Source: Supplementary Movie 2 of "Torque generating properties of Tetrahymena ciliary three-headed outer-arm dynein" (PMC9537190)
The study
The authors purify three-headed outer-arm dynein (OAD, 22S dynein) from Tetrahymena thermophila cilia and examine in vitro how it moves along, and moves, microtubules. They track OAD-coated microbeads in 3D on suspended microtubules and also film microtubules gliding over OAD fixed to glass.

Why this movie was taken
It is an example of the gliding assay. There are no cells. OAD is fixed to the coverslip, and rhodamine-labelled microtubules made from porcine brain tubulin are added at low density with 10 µM ATP at about 24 °C. Single panel, wide-field fluorescence shown in grey; white signal is rhodamine fluorescence. The paper does not say what the scattered bright spots are. One 5 s exposure was taken per 60 s cycle; the movie lasts 5 s at x60 speed (about 5 min), so there are only about six distinct images, each repeated. Field 47 × 47 µm; scale bar 10 µm.

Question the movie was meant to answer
How does a microtubule move over an OAD-coated surface, and what path does it take over several minutes?

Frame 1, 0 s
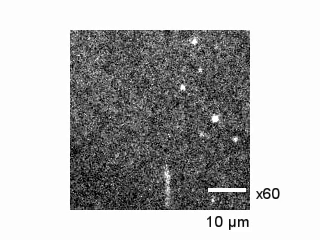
The system is a motor reduced to its essentials: three-headed outer-arm dynein fixed to glass, a microtubule above it, and ATP. In a cilium, each OAD is anchored by its tail to one doublet and its heads cyclically grip the neighbouring doublet, so that ATP-driven strokes slide the doublets and help bend the axoneme. Here the glass takes the place of the anchoring doublet. Dyneins step toward the microtubule minus end, so immobilised motors should push a free microtubule with its plus end leading, though nothing in this image marks polarity. At 10 µM ATP, nucleotide binding probably limits the cycle, keeping heads attached longer and gliding slow. The test is whether many motors with imperfect orientations can together drive sustained movement, and whether the path stays straight or curves.

At this moment one rhodamine-labelled microtubule, about 11 µm long, lies nearly straight close to the field edge. Its whole length is in reasonable focus, consistent with OADs holding it at the surface, although the motors themselves are unlabelled. A single image cannot show whether it is moving or which end leads, and the 5 s exposure would blur motion along its axis. The compact spots may be tubulin aggregates or short fragments; if they stay put, they can serve as landmarks for gliding.

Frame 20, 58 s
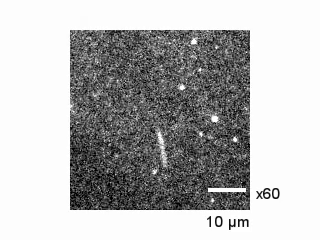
The OADs are now driving the microtubule forward along its own axis. Over one 60 s cycle it has advanced about 10 µm, roughly its own length, so its rear now lies about where its front end was, while most of the bright spots stayed fixed and rule out stage drift. That averages about 0.16 to 0.17 µm/s, though pauses between exposures would be missed. Free diffusion would not be expected to produce such an axial shift with so little sideways scatter, so many surface motors are probably pulling together, with a net force along the lattice despite their imperfect orientations. The leading end is presumably the plus end.

The microtubule has also turned about 8° to the left of its travel. Its front may be searching for the next OAD by thermal bending, or the motors may add a small sideways push; one turn cannot separate these. Its length is essentially unchanged, which argues against growth or shrinkage as the cause of its displacement.

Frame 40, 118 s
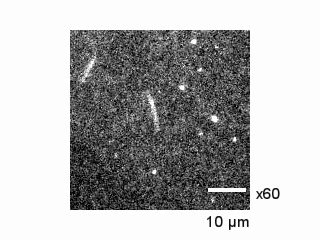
The OADs kept the microtubule gliding without loss of speed: it advanced another 10 µm or so in this cycle, again about 0.17 µm/s, and its rear now sits where its front was, with almost no sideways offset. Matching steps suggest that enough motors stay engaged to average out individual detachments, though brief pauses would be missed.

The microtubule has turned about another 5° left, and its body bows gently the same way, front pointing further left than rear. Weaker hints of this bow were already there, so it need not be a new bend. Its heading matches the direction its tip had one cycle earlier, within a few degrees. This suggests that the leading tip sets the path: probably its short free end binds the next OAD off-axis, and motors behind hold the rest to that track. Two successive left turns favour a sideways bias slightly, but thermal bending of the tip, or a filament that is itself slightly curved, could still produce them.

A second microtubule, about 7 µm long, has appeared. It may have landed from solution, or glided in: its axis traces back close to a faint signal seen at the field edge in the previous image. Gliding in straight along that axis would have carried its front nearly 14 µm, over 0.2 µm/s and faster than the first filament, so its arrival stays open. Its direction is still unknown.

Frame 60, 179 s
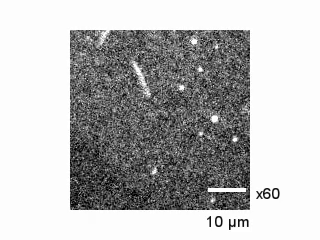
The OADs are driving both microtubules along their own axes. The first has advanced about 9 µm, roughly 0.15 µm/s, a modest slowing of about 12% that exceeds the measurement error. The second moved further, about 11 µm or 0.18 µm/s, with its front now out of the field. The shorter filament was therefore the faster one over the same minute. Gliding speed does not rise with the number of OADs a filament can contact, and it seems to vary locally or between filaments, perhaps with motor density or orientation. Falling ATP alone would not slow only one of them. Their headings differ by about 50° while the bright spots stay put, which argues against fluid flow.

The first microtubule has turned roughly another 9° left, onto the heading its tip had one cycle earlier, and its rear lies about 1.5 µm short of where that tip was, on the same line. This supports the tip-led path. The body may be a little straighter than before, but the difference is within error. A third left turn strengthens the case for sideways bias. The second filament shows no measurable turn: its rear moved along its earlier axis, though only a short segment remains visible, so bias is not established. Its motion points away from the field edge and fits gliding in, but only if it then moved faster than it does now; landing is not excluded.

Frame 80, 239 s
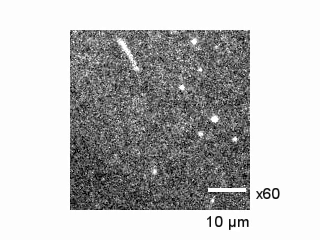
The OADs are still gliding the first microtubule along its axis, but more slowly. It advanced about 7 µm, or 0.12 µm/s, against about 0.17 at the start, continuing the slowing of the previous interval. Its rear stops roughly 3 µm behind where its front was, while its length holds and the bright spots stay put, so neither shrinkage nor drift explains the shorter step. A brief pause, a patch of fewer or poorly oriented OADs, or motors gripping without stroking could cause this. Falling ATP or photodamage is also possible; one filament cannot separate these.

The microtubule has turned about another 7° left and keeps its gentle leftward bow, with its rear on its old track, as tip-led gliding predicts. Continued left turning favours a sideways bias somewhat more, though each turn partly carries forward the curve already in the body, so the turns are not all independent. A filament with a built-in curve that does not rotate about its axis would also keep turning one way.

The second microtubule is gone, probably carried out of the field: its rear needed only about 4 µm to leave. Detachment is not excluded, and its speed cannot test for general slowing.

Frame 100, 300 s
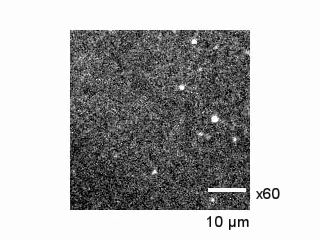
The OADs no longer hold a visible microtubule in the field, and how the first one left is uncertain. Its front was under 3 µm from the edge, so gliding out is the obvious route, but its rear needed to travel about 12 µm on a straight course. That requires roughly 0.2 µm/s, above any interval measured directly; the second filament reached 0.18. At its earlier 0.17 µm/s, some 2 µm should remain in view; at the last interval's 0.12, about 5 µm. Either the motors sped up, or the filament detached or broke. A faint signal on the field edge, close to where its track leads, could be its rear just leaving, but is barely above the noise.

Several bright spots remain sharp and in place, so drift or defocus is not the cause, and complete bleaching in one cycle is unlikely. ATP depletion also becomes less likely as the reason for the slowing, because nucleotide-free dyneins normally grip microtubules tightly.

Over the four measured intervals, OADs moved it about 36 µm, averaging 0.15 µm/s, along a gentle left curve. One track cannot establish a consistent sideways bias.

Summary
Outer-arm dyneins, fixed to glass in place of their anchoring doublet, use ATP to slide microtubules, probably plus end first. The polarity, the motors and the individual strokes are not visible. From 0 to 58 s they moved a microtubule about 10–11 µm long forward by nearly its own length, at about 0.17 µm/s, and held that pace to 118 s. It then slowed, to about 0.15 µm/s by 179 s and 0.12 by 239 s, turning left in every interval. A second, shorter microtubule, seen at 118 and 179 s, glided at about 0.18 µm/s on a heading about 50° away, while the first slowed. This argues against flow, and against speed rising with the number of motors a filament can contact. By 300 s neither remained: the second probably glided out, while the first glided out faster or was lost from the surface.

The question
The movie answers this partly. The microtubule moves lengthwise, and at each measured interval its rear arrives on the line where its front had been, with sideways slip of about 0.2 µm or less. Bright spots stay fixed, so the motion is not drift (0, 58, 179 and 239 s). Its path is a gentle left curve, turning about 28° over roughly 36 µm in four minutes. In all four intervals the body's new heading matched the direction its tip had one cycle before, within a few degrees, which supports a leading tip that steers the body. Imaging once per minute hides pauses, and uniform labelling hides rotation about the long axis. The movie's legend says OAD-driven microtubules tend to turn left; this track agrees but cannot show it alone, the second filament showed no measurable turn, and the exit before 300 s is unseen.

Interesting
First, all the first filament's turns went left, giving a radius of roughly 70 µm. This could reflect a sideways component of the dynein stroke: some axonemal dynein heavy chains can generate torque (PMC7215579), and surface-bound Tetrahymena axonemal dynein was reported to rotate microtubules as it moved them (PMC4137274). Thermal tip steering could also produce it. With the path persistence length of 0.1–0.5 mm measured on kinesin (PMC8866476), random steering would give about 15–34° over this distance. A curved filament is a third possibility, so confidence from this track is low. Tracking many polarity-marked filaments, with image handedness checked, would test for bias.

Second, the first microtubule slowed between 118 and 239 s, yet leaving the field by gliding needed about 0.2 µm/s, as did the second one's arrival if it glided straight in. Motor patches or pauses could make the speed uneven. The slowing is fairly certain, its cause is not. Faster imaging, varied OAD density and an ATP-regenerating system would separate these causes.

Third, a spot absent at 0 s appeared near the microtubule's rear by 58 s and stayed to 300 s, on a surface that moves microtubules. It may be a tubulin aggregate or a fragment held by inactive motors. Its arrival is clear, its identity a guess. Spinning down the tubulin, or adding excess ATP, would test this.

